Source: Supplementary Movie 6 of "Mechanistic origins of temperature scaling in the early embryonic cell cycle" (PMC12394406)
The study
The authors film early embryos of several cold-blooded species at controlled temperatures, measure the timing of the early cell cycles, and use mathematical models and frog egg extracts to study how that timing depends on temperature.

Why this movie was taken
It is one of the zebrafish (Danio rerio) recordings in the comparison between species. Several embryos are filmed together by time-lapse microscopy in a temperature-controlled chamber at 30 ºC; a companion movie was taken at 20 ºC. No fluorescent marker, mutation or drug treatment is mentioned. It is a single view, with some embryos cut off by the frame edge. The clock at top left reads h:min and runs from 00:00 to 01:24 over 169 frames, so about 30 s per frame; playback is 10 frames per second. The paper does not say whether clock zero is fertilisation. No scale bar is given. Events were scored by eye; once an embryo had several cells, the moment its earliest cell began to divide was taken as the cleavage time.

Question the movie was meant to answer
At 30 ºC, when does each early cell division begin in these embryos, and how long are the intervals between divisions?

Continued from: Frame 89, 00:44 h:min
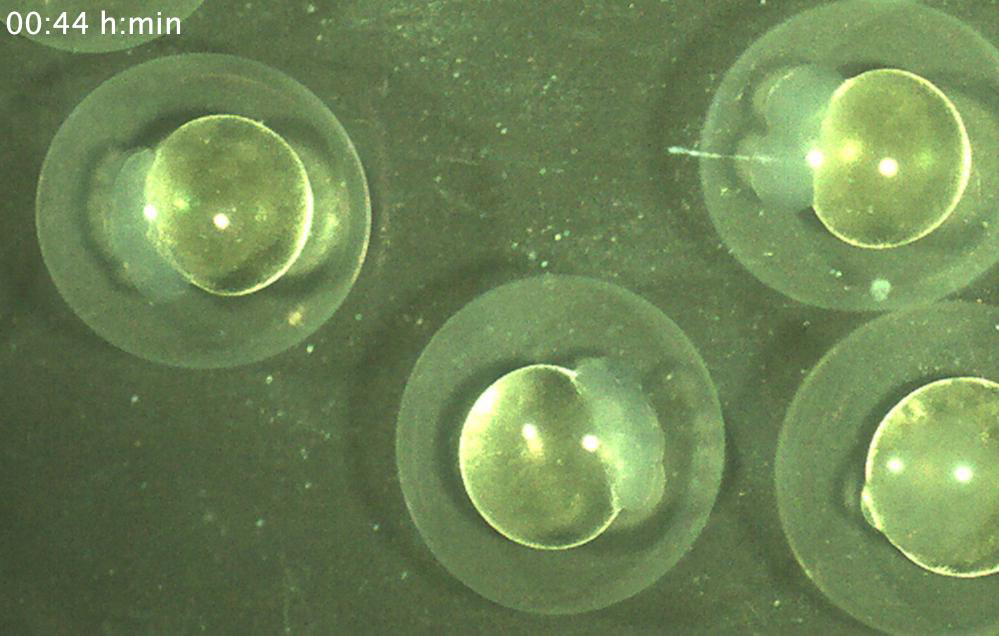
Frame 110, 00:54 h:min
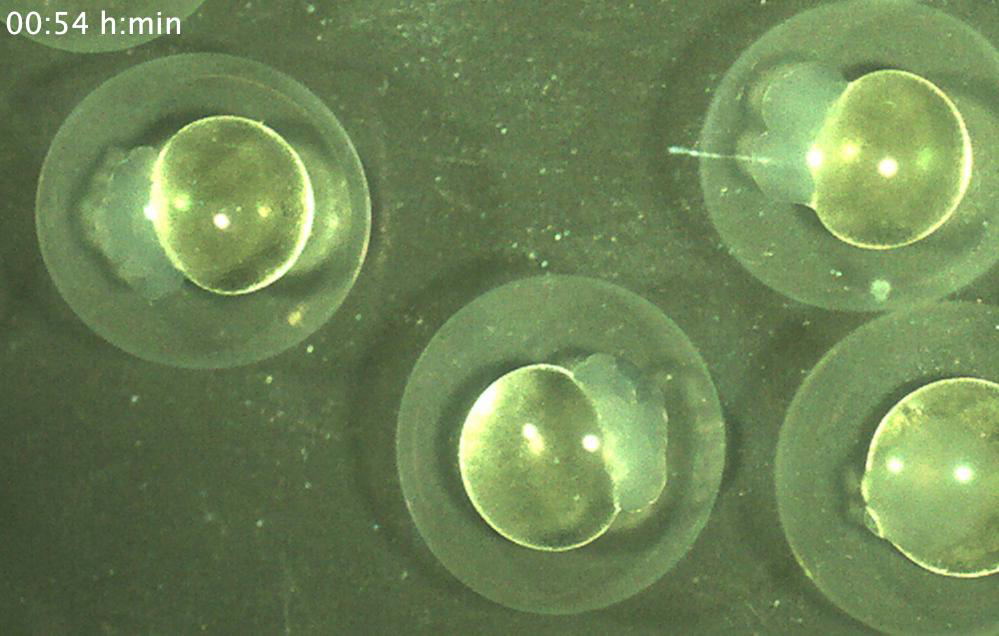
The embryos have probably completed another cleavage, and their caps are now built of smaller blastomeres. The upper-left embryo shows it best: its smooth, low cap becomes scalloped from about 00:45-00:47, then separates into several small, rounded domes while the yolk flattens beneath them. This repeats the mound, furrow, rounding order, about 13 min after the previous cleavage. It would be the fifth, from 16 to 32 cells, if the earlier counts are right. Mitotic exit probably released cortical contractility, driving furrowing and then rounding.

In the central embryo, a step appears in one shoulder of the cap at about 00:49 and grows into small bumps by 00:51-00:53, while the outer edge stays smoother. Overlapping cells make this onset uncertain, but it comes about 14 min after that of 00:35. The upper-right cleft nearly closes by 00:46-00:48, then reopens from about 00:49-00:50 and is deep again at 00:52-00:53, about 14 min after it first appeared. The same boundary reopening once per cycle need not be a new furrow, but it marks the same phase. Beside the cut-off embryo's yolk, the single bulge becomes two small lobes by about 00:49; a marginal cell dividing is plausible, but a slight turn could also expose a neighbour.

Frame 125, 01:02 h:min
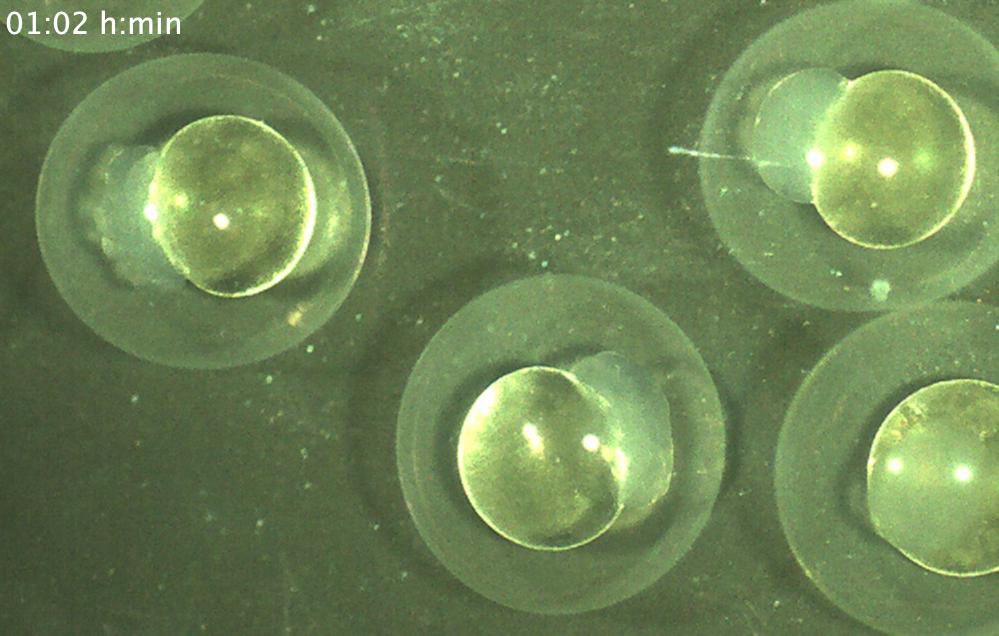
The blastomeres go through another relaxation, pressing together into low, smooth caps before furrowing resumes in at least one embryo. In the central embryo, the small domes at one end of the cap sink from about 00:56 and merge into a continuous mound by 00:58-00:59, while the yolk bulges back beneath them. The upper-left domes also flatten by about 00:57-00:58, then its margin becomes finely scalloped again by about 01:00-01:02. That is probably the sixth cleavage, though the overlapping cells hide its onset. The scalloping returns about 14-15 min after that of 00:45-00:47. That is close to the earlier intervals, and outlines this coarse cannot show whether the cycle is lengthening.

The upper-right cleft fills in over the same minutes, and by about 00:59 its two lobes form one smooth dome, so its cells show no clear lag in this merging. Its boundary opens and closes once per cycle, probably as cortical tension and cell contact change, so only its first appearance could have been a cleavage. The small lobes on the cut-off embryo flatten away by about 00:58, consistent with relaxing marginal cells or a slight turn.

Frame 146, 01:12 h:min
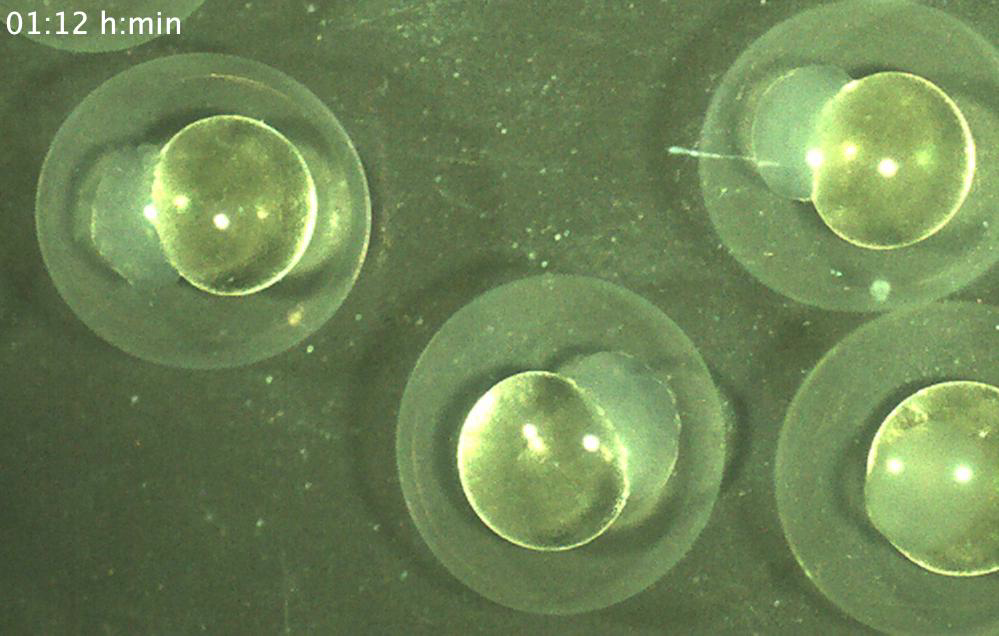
The caps are changing from rows of separate domes into compact mounds of many small blastomeres. In the central embryo, the low, straight-edged cap swells outward from about 01:05-01:07 into a taller, rounder dome with a finely beaded edge, while its boundary with the yolk straightens. By 01:12 the beading has softened and the yolk bulges back somewhat. That fits rounding after the probable sixth cleavage, then the start of another relaxation, but no single furrow onset can be scored. The upper-left cap loses its irregular scallops and becomes smoother, consistent with relaxing blastomeres pressing together.

The upper-right cap draws in at its waist around 01:07-01:09 but stays a broad dome, without the deep cleft of earlier cycles. Smaller cells probably make each contraction less visible in the outline. In other zebrafish work, the 64-cell stage is the first with cells completely covered by others, so many divisions would now be hidden. The weaker shape change need not mean that the oscillator is slowing or losing synchrony.

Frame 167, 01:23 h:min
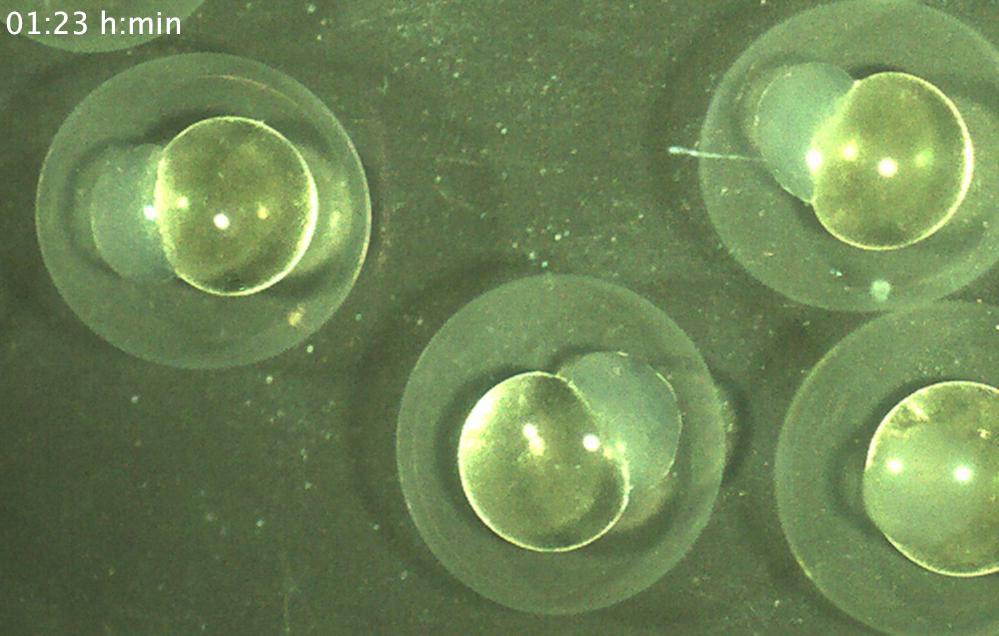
The blastomeres are packing into smoother, more compact mounds, and division is now hard to read from the outline. The upper-left cap loses its uneven edge and draws in slightly at its lower margin. The central cap becomes a fuller dome with a sharper notch where it meets the yolk. At upper right, the cap margin sharpens into small points against the yolk around 01:16-01:19. Its lower flank then slopes outward and straightens, most tapered at about 01:20-01:21, while the cap bulges farther at its upper end. The same tapering was seen near 00:09, 00:24, 00:39, 00:52 and 01:06, so its shape cycle is still turning, with an average period of about 14 min.

Cortical tension, together with adhesion between ever-smaller cells, probably rounds these mounds. The points are probably marginal blastomeres, which in other zebrafish work stay connected to the yolk cytoplasm at this age. They could be pulling or spreading there, but their activity cannot be resolved.

At 13-15 min spacing, a seventh cleavage, from 64 to 128 cells, would fall at about 01:13-01:17 in the upper-left embryo and a few minutes later in the central one. The central dome's rounding fits this, but no furrow onset is visible. The differing shapes do not show lost synchrony, because orientation and overlapping cells also affect the outlines.

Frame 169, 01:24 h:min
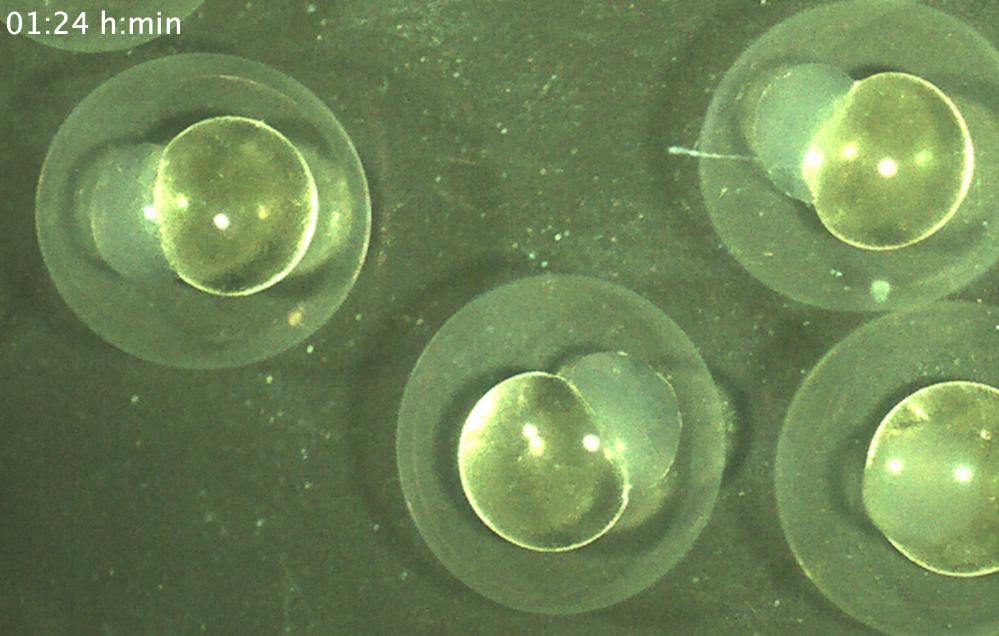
The blastomeres hold their packed arrangement through the last minute of the movie. All three side-view caps keep their compact domes and their margins with the yolk, and no new furrow or relaxation stands out. One minute is less than a tenth of the 13-15 min shape cycle, so this stillness does not mean that the oscillator has stopped. If the seventh cleavage began in the upper-left embryo at about 01:13-01:17, the next would be due there at about 01:26-01:32, after the end of the recording. Cdk1 may therefore be rising again inside these cells, but nothing visible reports it.

Across the movie, the outlines support repeated cleavage about every 14 min at 30 ºC. Furrow onsets were clear near 00:19 and 00:20-00:21, and new cell boundaries appeared inside the caps near 00:32-00:33 and 00:35; the later divisions and cell counts are inferred from scalloping and rounding. The once-per-cycle tapering of the upper-right cap gives a similar period. The outlines are too coarse to show whether the cycle lengthened by a minute or two or whether the cells of one embryo lost synchrony.

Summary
Each zebrafish embryo divides its clear cytoplasmic cap while the yolk stays uncut. From other work, maternal cyclin B-Cdk1 paces these cycles and APC/C ends each mitosis. At 00:00 at least two embryos already have two or more cells. The blastomeres repeatedly relax into low mounds, furrow, then round up. In the upper-left embryo a furrow starts at about 00:19; in the central embryo two furrows start at 00:20-00:21, and the cells round into a row of four by about 00:25-00:27. High Cdk1 probably restrains cortical contractility, and mitotic exit releases actomyosin to furrow and round the cells.

The next division adds cells in depth: new contours appear inside the upper-left cap at 00:32-00:33 and inside the central cap at 00:35, when a notch also appears at upper right. Later divisions are inferred from scalloping in the upper-left embryo near 00:45-00:47 and 01:00-01:02, and from a step in the central cap near 00:49. By 01:24 the caps are compact mounds of apparently small, overlapping cells. Probable stages, from 8 cells at 00:21 to perhaps 128, rest on expected cleavage patterns, not counts.

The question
The movie answers this partly. The third cleavage, probably 4 to 8 cells, begins at 00:19 (upper-left) and 00:20-00:21 (central); the probable fourth begins at 00:32-00:33 and 00:35. The intervals are therefore about 13-14 and 14-15 min. Scalloping in the upper-left embryo continues at about 13-15 min spacing. The upper-right cap, whose early furrows are hidden, tapers onto its yolk near 00:09, 00:24, 00:39, 00:52, 01:06 and 01:20-01:21, averaging about 14 min. My estimate at 30 ºC is about 14 min per cycle, and lengthening by a minute or two cannot be resolved. Frames at 00:00 and 00:31 show the change from two lobes to a row of cells; 00:54 and 01:24 show why later onsets are hidden. Time since fertilisation is unknown.

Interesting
1. The blastomeres relax before furrowing and round up afterwards. At upper right the early cycles are lopsided: relaxation takes about 10 min, tightening about 3. Cortical tension may follow Cdk1 inversely, as in starfish oocytes [PMC5636809], so outline shape could time cycles when furrows are hidden. I am fairly confident of the shape cycle, less of its cause. Imaging a Cdk1 sensor with myosin, and testing Cdk1 or myosin inhibitors, would check it.

2. The yolk shrinks in outline in all three side-view embryos, its radius falling by about 10% in the central one and 4-5% in the others, while the central cap looks larger. Cytoplasm may still be streaming out of the yolk during cleavage. My confidence is moderate, because cap and yolk also change shape and turn. Volume imaging with labelled yolk granules, with and without actin inhibition, would test it.

3. The upper-right cleft opens from 00:35, nearly closes by 00:46-00:48, reopens from about 00:49 and is gone by 00:59. One boundary opening once per cycle suggests that cell contacts loosen and tighten with cortical tension, though a slow tilt of this cap could contribute. My confidence is low from this view. Labelling nuclei and membranes in animal-pole views would separate these possibilities.

